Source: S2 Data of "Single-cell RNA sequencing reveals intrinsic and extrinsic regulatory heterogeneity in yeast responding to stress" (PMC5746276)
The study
The authors compare individual, genetically identical budding yeast cells (Saccharomyces cerevisiae) before and after salt stress, using single-cell RNA sequencing and live imaging of fluorescently tagged stress regulators.

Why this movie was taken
It is a representative time course of strain AGY1328 (BY4741 background), carrying Dot6-GFP and Msn2-mCherry in the same cells. Msn2 activates stress-defence genes; Dot6 represses ribosome-biogenesis genes; both can move between cytoplasm and nucleus. Green is presumably Dot6-GFP and red Msn2-mCherry (colours not stated for the movie); no separate nuclear marker is described for live imaging. Single merged panel, epifluorescence, 100x objective, cells stuck to a coverslip under steady medium flow at 30 °C. 0.7 M NaCl enters at 81 min. Images were taken every 300 s; no clock is visible in the frames supplied. The caption says the scale bar is white before NaCl and red after; the last frame's bar is 10 µm, and none is visible in the first.

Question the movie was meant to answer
Where are Msn2 and Dot6 in each cell over time, before and after NaCl, and how do the two compare within the same cell?

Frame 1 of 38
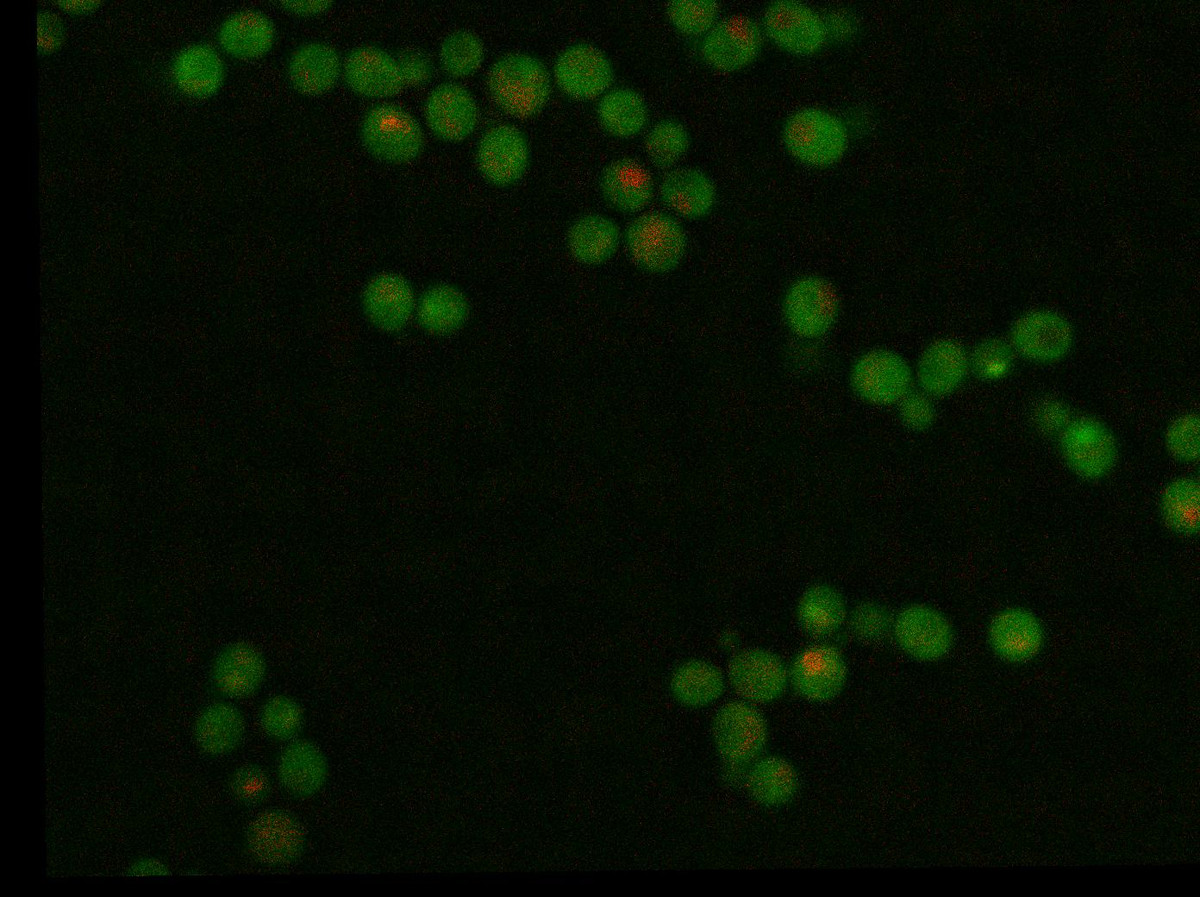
These budding yeast are in steady flow about 81 minutes before salt arrives, and most look unstressed, with both regulators largely outside the nucleus. In growing yeast, PKA and TORC1-Sch9 signalling is known to keep Msn2 and Dot6 phosphorylated and mostly cytoplasmic. When that signalling falls, both can enter the nucleus, Msn2 to switch on defence genes and Dot6 to repress ribosome-biogenesis genes, so protection rises as costly growth is cut back. The NaCl step will test whether the two move together in each cell, as the water loss it causes disturbs growth signalling and activates the Hog1 pathway.

Dot6-GFP fills most cells diffusely, and small buds on several mothers suggest the population is dividing. The genetically identical cells already differ: a minority hold Msn2-mCherry in one compact patch, in the nucleus or the vacuole, while their Dot6 stays mostly spread out. In several of these, including one of the brightest, Dot6 is depleted at the patch, which fits a vacuole better; work with this same strain also saw probable vacuolar mCherry in some cells (PMC9678356). One small cell concentrates both proteins at the same spot, and a budded mother concentrates Dot6 without matching Msn2. These may be spontaneous nuclear visits, known for both factors in unstressed yeast, so the regulators can probably act separately. A single frame cannot show whether they are brief.

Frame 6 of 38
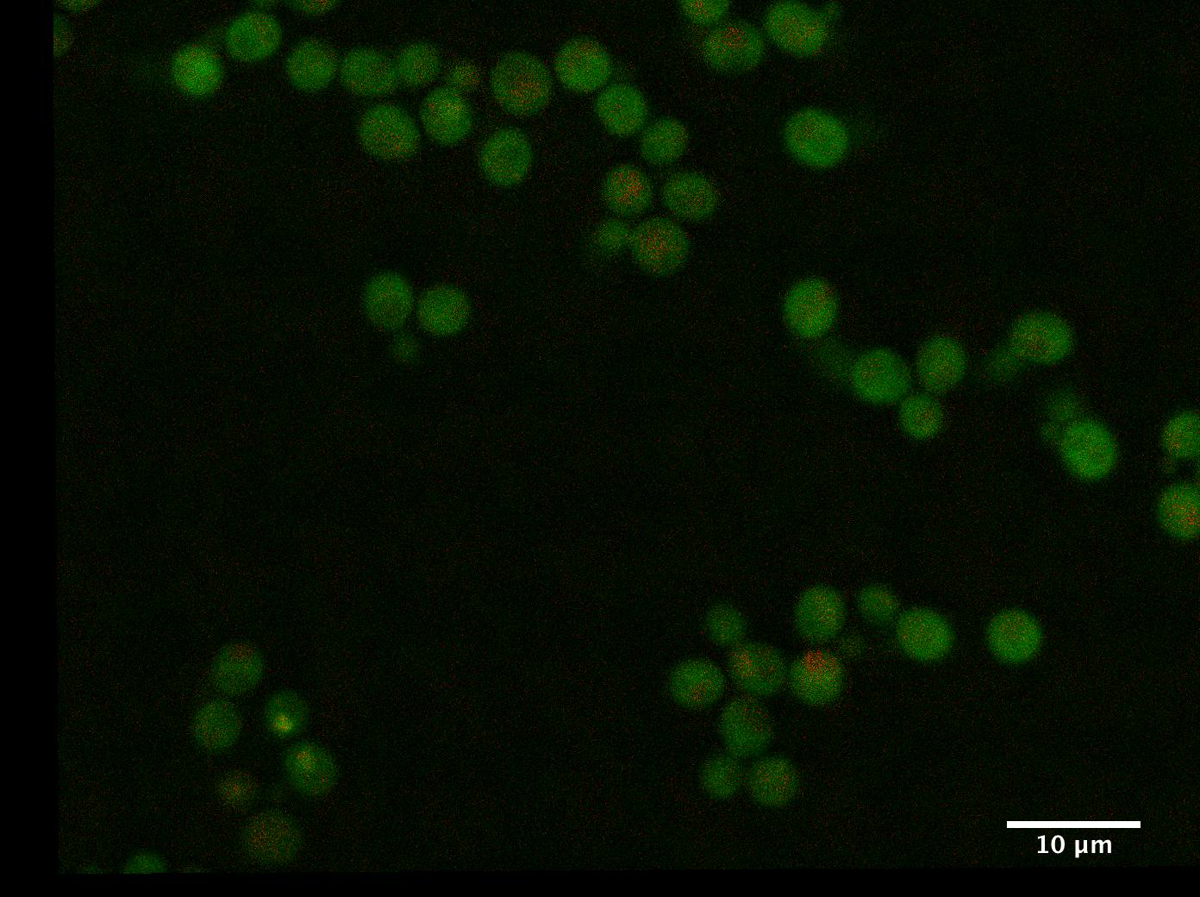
Still in salt-free medium, the cells keep growing while Dot6 makes brief visits to what is probably the nucleus. Buds enlarge and new ones appear over these 25 minutes, so such visits do not stop growth. The budded mother that held Dot6 at the start lost it within one 5-minute interval. Dot6 then gathered in two adjacent small cells during the same 10 to 15 minutes, first brighter in one and now in the other, where Msn2 overlaps it. Although cells across the field are not synchronised, these two neighbours are: if they are mother and daughter, they may share a signalling state, as other work found for Dot6 pulses in two-cell colonies (PMC9678356). A mother and its bud briefly concentrated both proteins, then dispersed them. Short dips in PKA or TORC1 activity could release both regulators together; in other work, Msn2 pulses this way in unstressed yeast.

Msn2 alone behaves differently: one cell's patch faded over about 15 minutes, another's, sitting in a Dot6-poor region, weakened slowly, and a third's has lasted throughout without matching Dot6. Such persistence makes vacuolar mCherry more likely there, though prolonged nuclear Msn2 remains possible. Pulses shorter than 5 minutes would be missed.

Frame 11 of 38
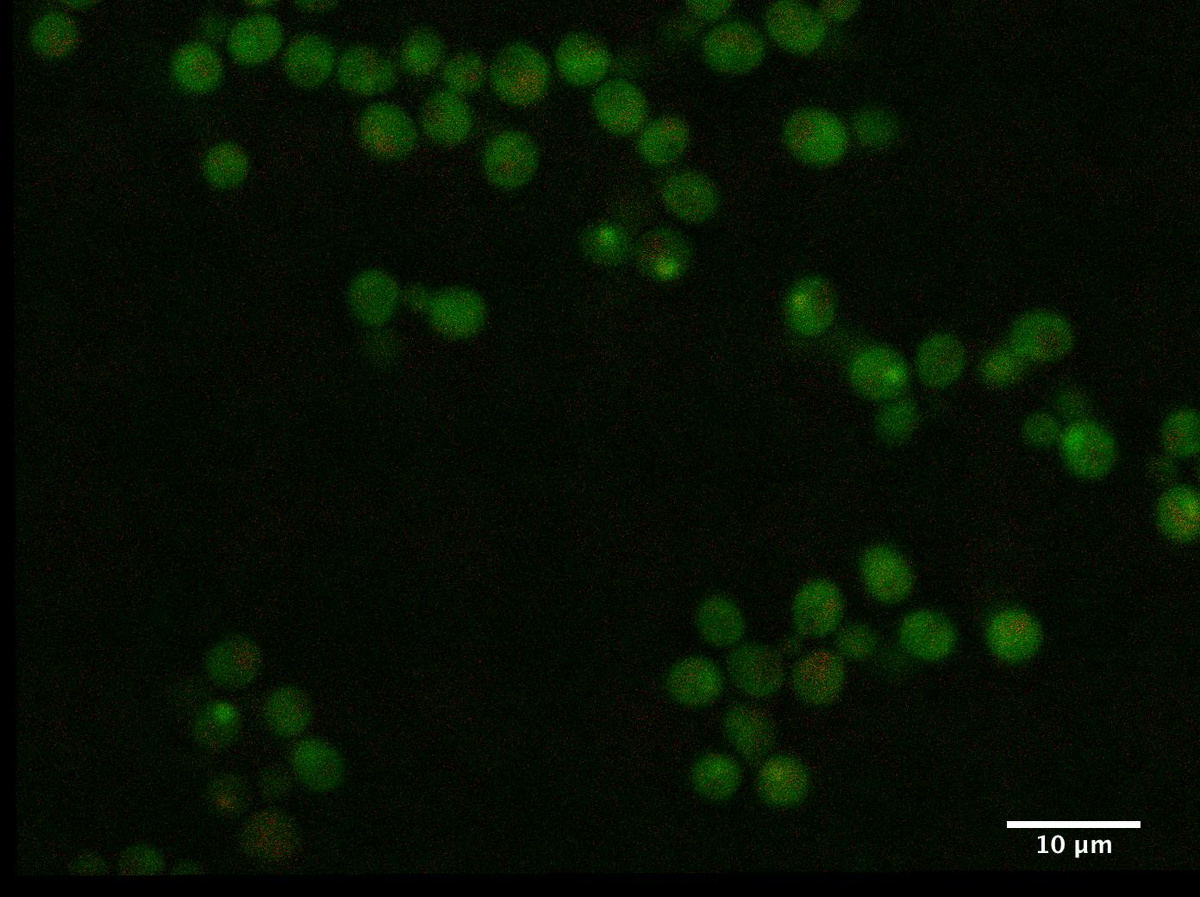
Still without salt, cells keep sending Dot6 into what is probably the nucleus, and the share showing a focus has risen from under a tenth to about a fifth. One cell of the earlier adjacent pair released Dot6 within 10 minutes, while its partner kept a fading focus for most of this interval and another cell in that cluster began its own episode. In a different cluster, two touching cells gathered Dot6 together about 10 minutes ago and still hold it. Pulses are therefore scattered across the field but can coincide between neighbours, which fits dips in PKA or TORC1 signalling within cells of shared history better than a change in the shared medium. One small cell concentrated Dot6 for about 10 minutes, then lost it.

Coupling to Msn2 varies. A growing mother gathered both proteins on its bud-facing side, then lost the focus within 10 minutes. Another mother showed a clear joint focus in just one image. One newly arrived cell, bright with Dot6 but lacking a matching Msn2 patch, dispersed it over about 10 minutes, so Dot6 can probably respond without Msn2, though this cell's history is unknown. The long-lasting Msn2 patch has become more diffuse; a vacuole moving out of focus could do this as well as slow export.

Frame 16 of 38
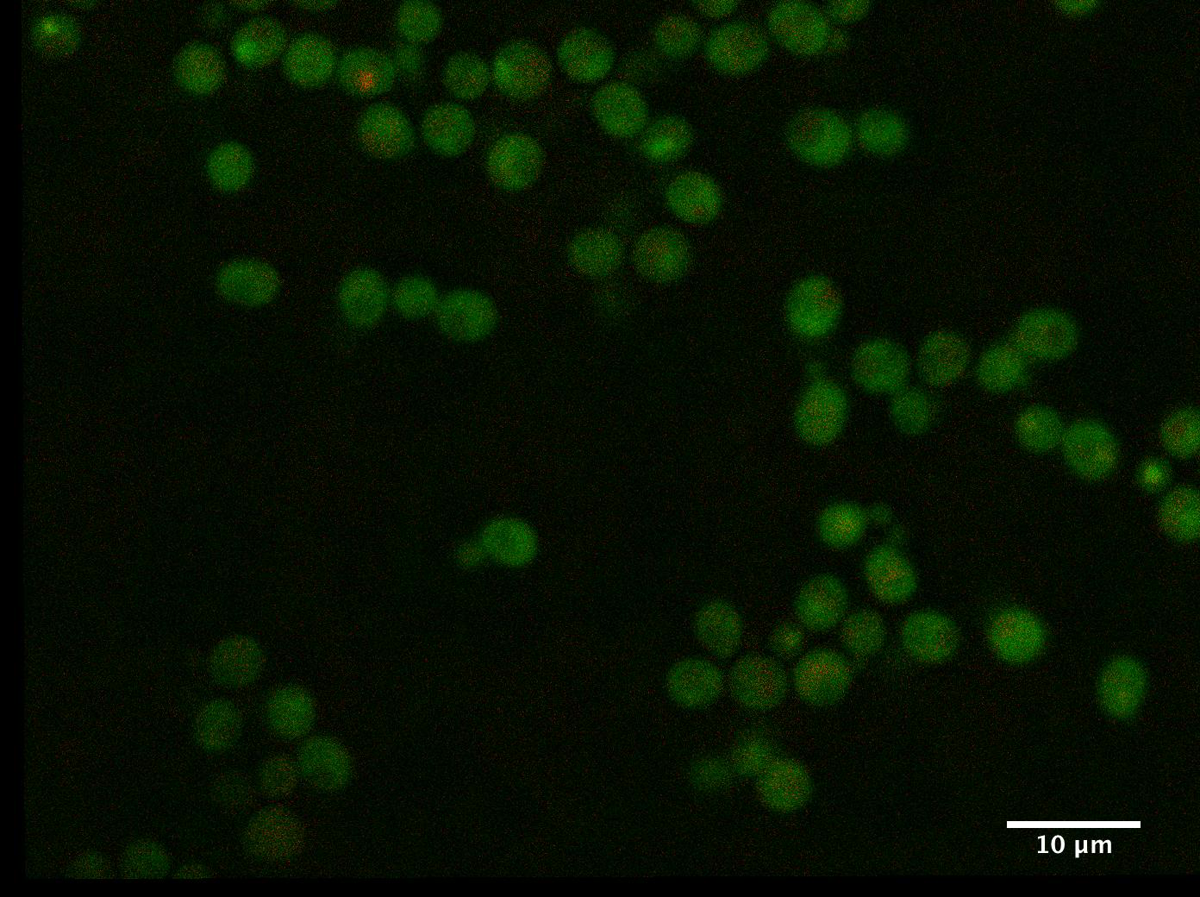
At about 75 minutes, just before salt, the population is still growing and most cells have returned Dot6 to the cytoplasm, so the baseline is low, with scattered pulses. The bud between two adjoining cells has enlarged clearly. Several full-sized cells, some already budded, appeared abruptly on open glass, so flow probably delivered them.

Pulse length varies between neighbours. Both cells of the central pair held Dot6 at the start; the larger released it within 5 minutes, while the smaller kept it for another 10 and dispersed it by 20. This fits separate signalling histories inside each cell. New Dot6 foci include one in a small cell near the field's edge, where Msn2 overlaps and the joint signal lasts several images.

Another cell now shows a compact Msn2 spot without matching Dot6, possibly an independent pulse, though one image cannot establish that. In a mother whose Dot6 focus faded within 10 minutes, mCherry stayed in a separate, Dot6-poor region, so vacuolar signal is likely there.

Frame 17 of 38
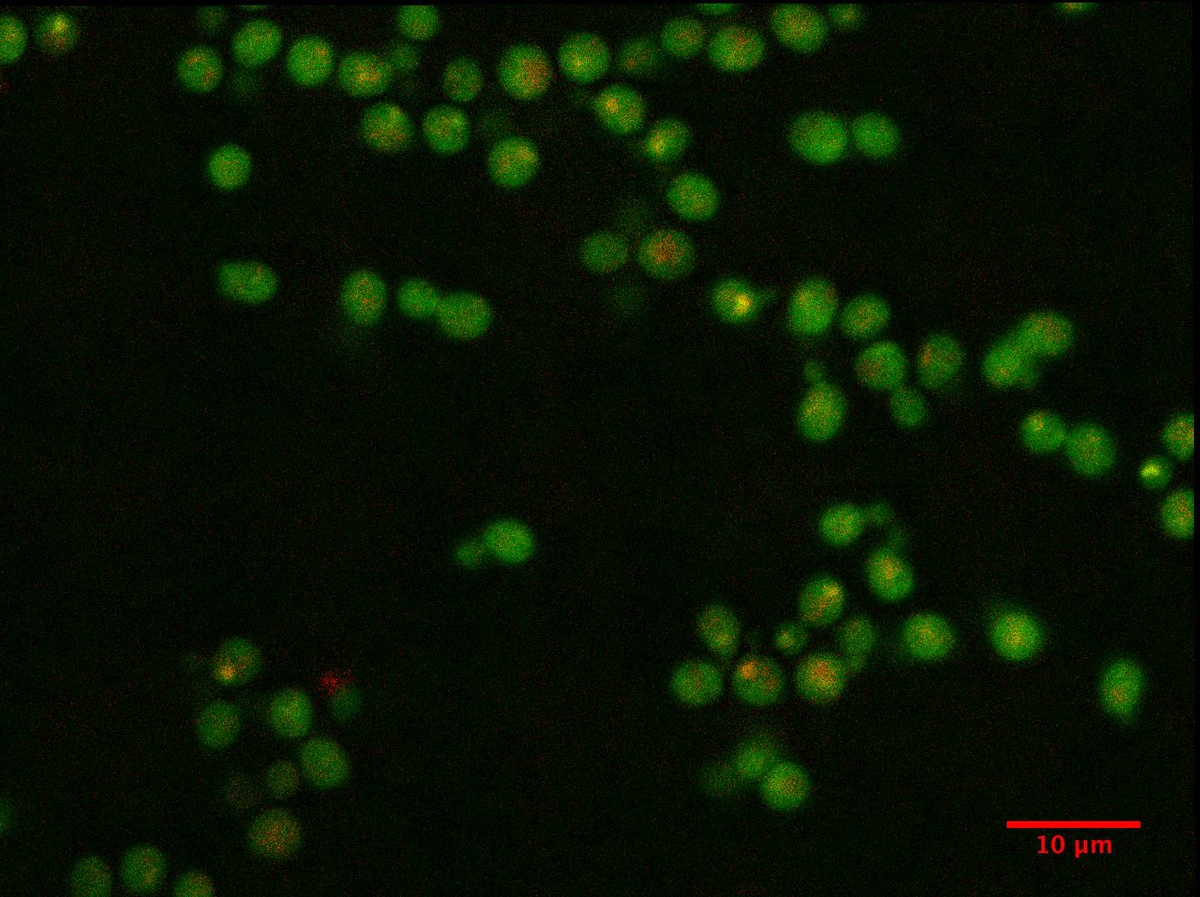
The salt has evidently just arrived, and Msn2 is already moving while Dot6 has barely begun. The scale bar has switched to its post-NaCl form, although frame timing puts this at about 80 minutes. Nearly nine in ten cells have a smaller outline than five minutes ago, by about 15% on average, as expected when salt draws water out. They are also brighter, by more than shrinkage alone would give, so refocusing or image scaling probably adds to it and brightness cannot be read as new protein.

Msn2 now gathers in many cells at once, unlike the scattered pulses before. In about two-thirds of cells it is concentrated where Dot6 is brightest, up from under a quarter, whereas only about one cell in ten has a clear Dot6 focus, no more than before. The Msn2 patches also no longer lie in Dot6-poor regions, so sharpened vacuolar signal is an unlikely explanation for most of them. Falling PKA activity probably leaves Msn2 dephosphorylated and imported; such relocation needs no new protein, so it can occur within minutes. Dot6 may need a deeper or longer drop in phosphorylation, or be imported more slowly. In one clustered cell Msn2 forms a distinct focus with little matching Dot6. The isolated Msn2 spot seen five minutes ago has dispersed, supporting a brief event. The newly arrived cell with strong overlap has no visible pre-salt history.

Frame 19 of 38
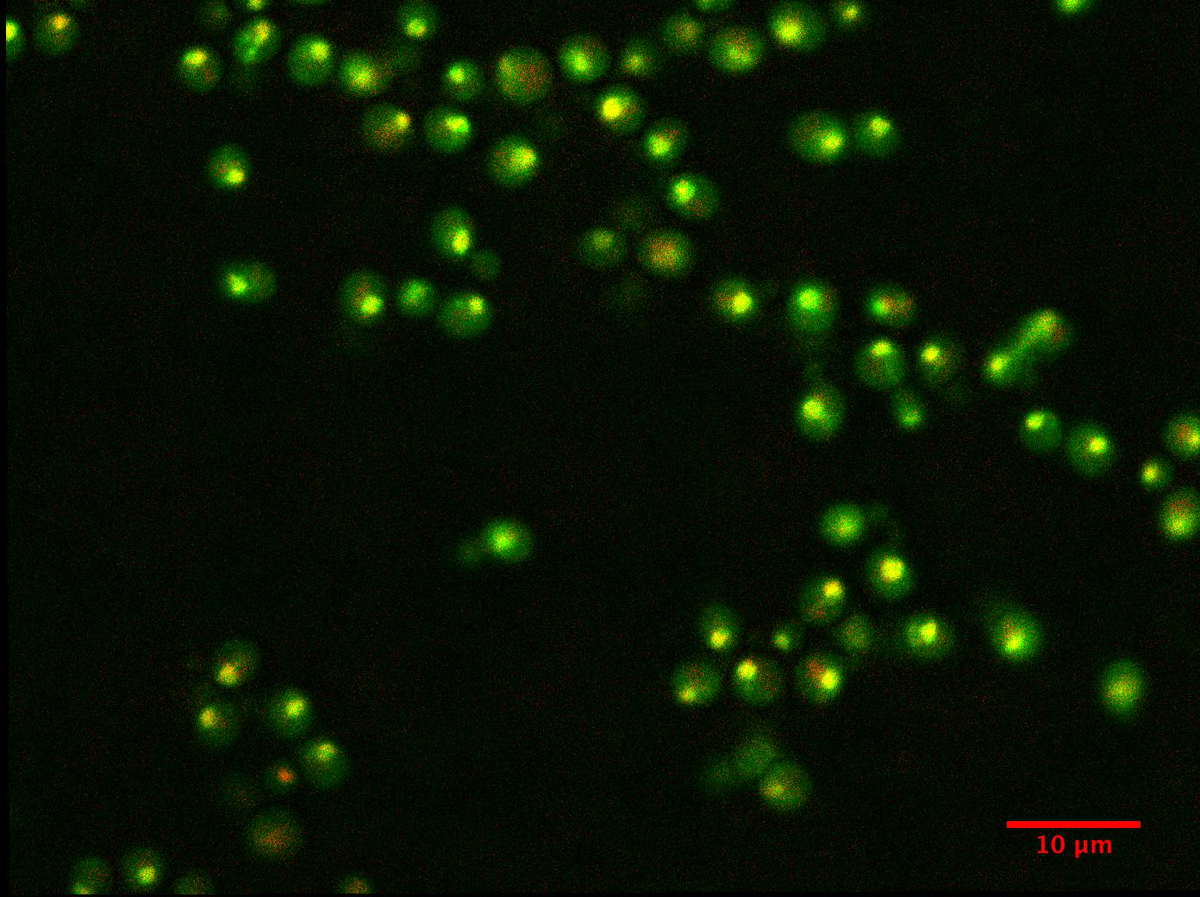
Salt has now driven both regulators into what is almost certainly the nucleus in nearly every in-focus cell. Dot6 and Msn2 share one compact focus per cell, while the surrounding cytoplasm looks depleted, so existing protein is probably being relocated. Msn2 started first: its patches at 80 minutes lay where the joint foci are now in most cells. Dot6 caught up within the next 5 minutes, when cells with a clear Dot6 focus rose from about one in ten to nine in ten, and both foci then held or strengthened. Salt probably lowers PKA and TORC1-Sch9 signalling, allowing both factors to be dephosphorylated and retained, so defence genes can be activated as ribosome building is restrained. A short Msn2 lead suggests that Dot6 is less sensitive to the drop, or slower to be imported. Cell outlines are now about a fifth smaller than before salt, so water loss is still unrelieved.

Small buds without a focus beside mothers that have one fit buds that have not yet received a nucleus. Several cells keep a second, Dot6-poor mCherry region next to the joint focus, which favours vacuolar signal there. Differences remain: one small clustered cell is Msn2-rich with little Dot6, and two larger cells keep broad mCherry without a sharp joint focus.

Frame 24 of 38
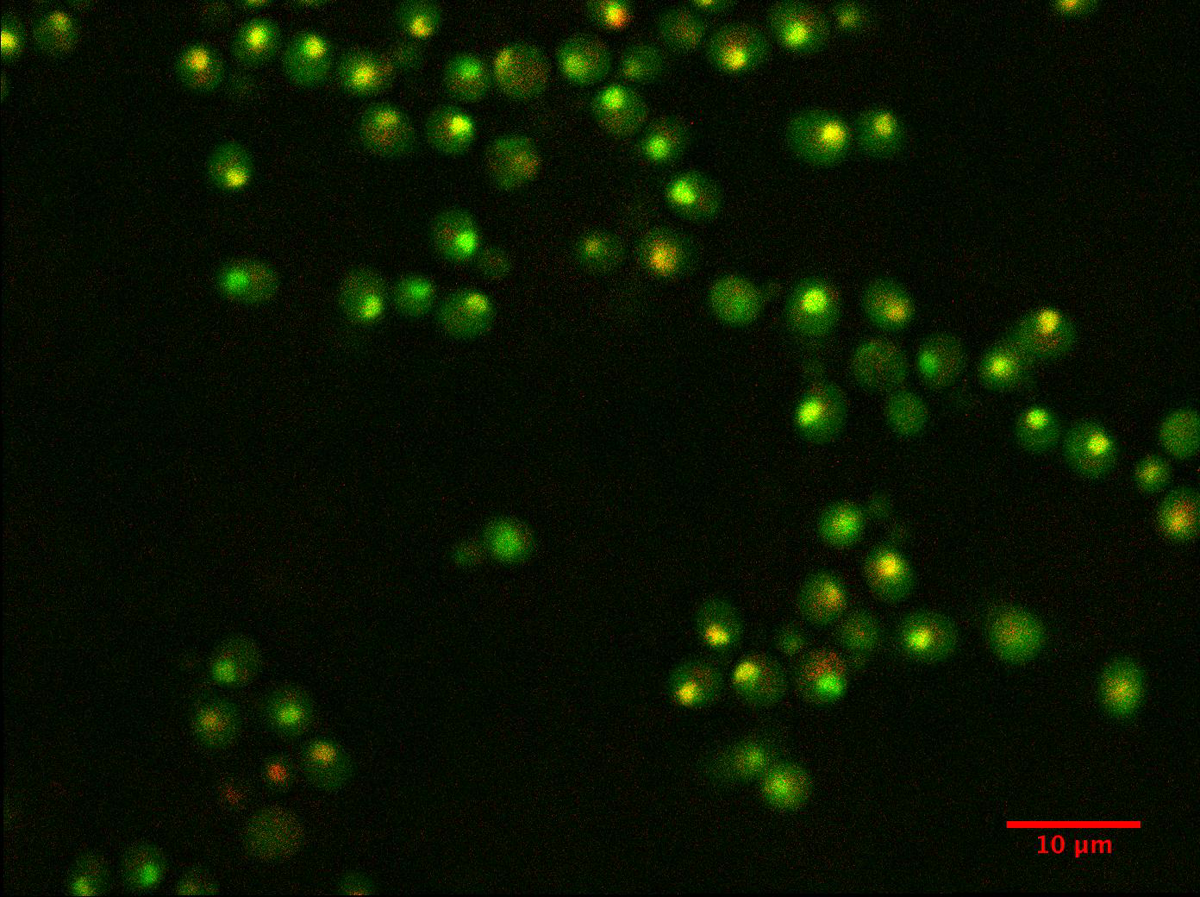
About 35 minutes into salt, the shared response is still strong but is starting to break into individual recoveries, with Msn2 leading the way out. More than four in five cells keep a joint focus, yet across the field Msn2's enrichment there has dropped by about a fifth since 90 minutes while Dot6's has hardly changed. Cells differ: one clustered cell dispersed both by about 105 minutes, while an adjacent cell lost Msn2 over the next 10 minutes and still keeps Dot6. Cell outlines remain about a fifth smaller than before salt, so this first release comes before visible volume recovery. Glycerol build-up through Hog1 is probably under way, letting PKA and TORC1-Sch9 rephosphorylate the factors at a cell-specific pace.

In one cell where Msn2 weakened first, the Dot6-poor mCherry region persists after the joint focus loses Msn2, supporting vacuolar signal there. Neighbours still show strong nuclear Msn2, so bleaching alone is unlikely. Dot6 may need stronger signalling to be exported, or be rephosphorylated more slowly, prolonging the brake on ribosome building.

A joined pair first had a bright bridge between two foci, then separate foci by about 105 minutes. This is probably a nucleus finishing its division between mother and bud under stress, which strengthens the nuclear reading.

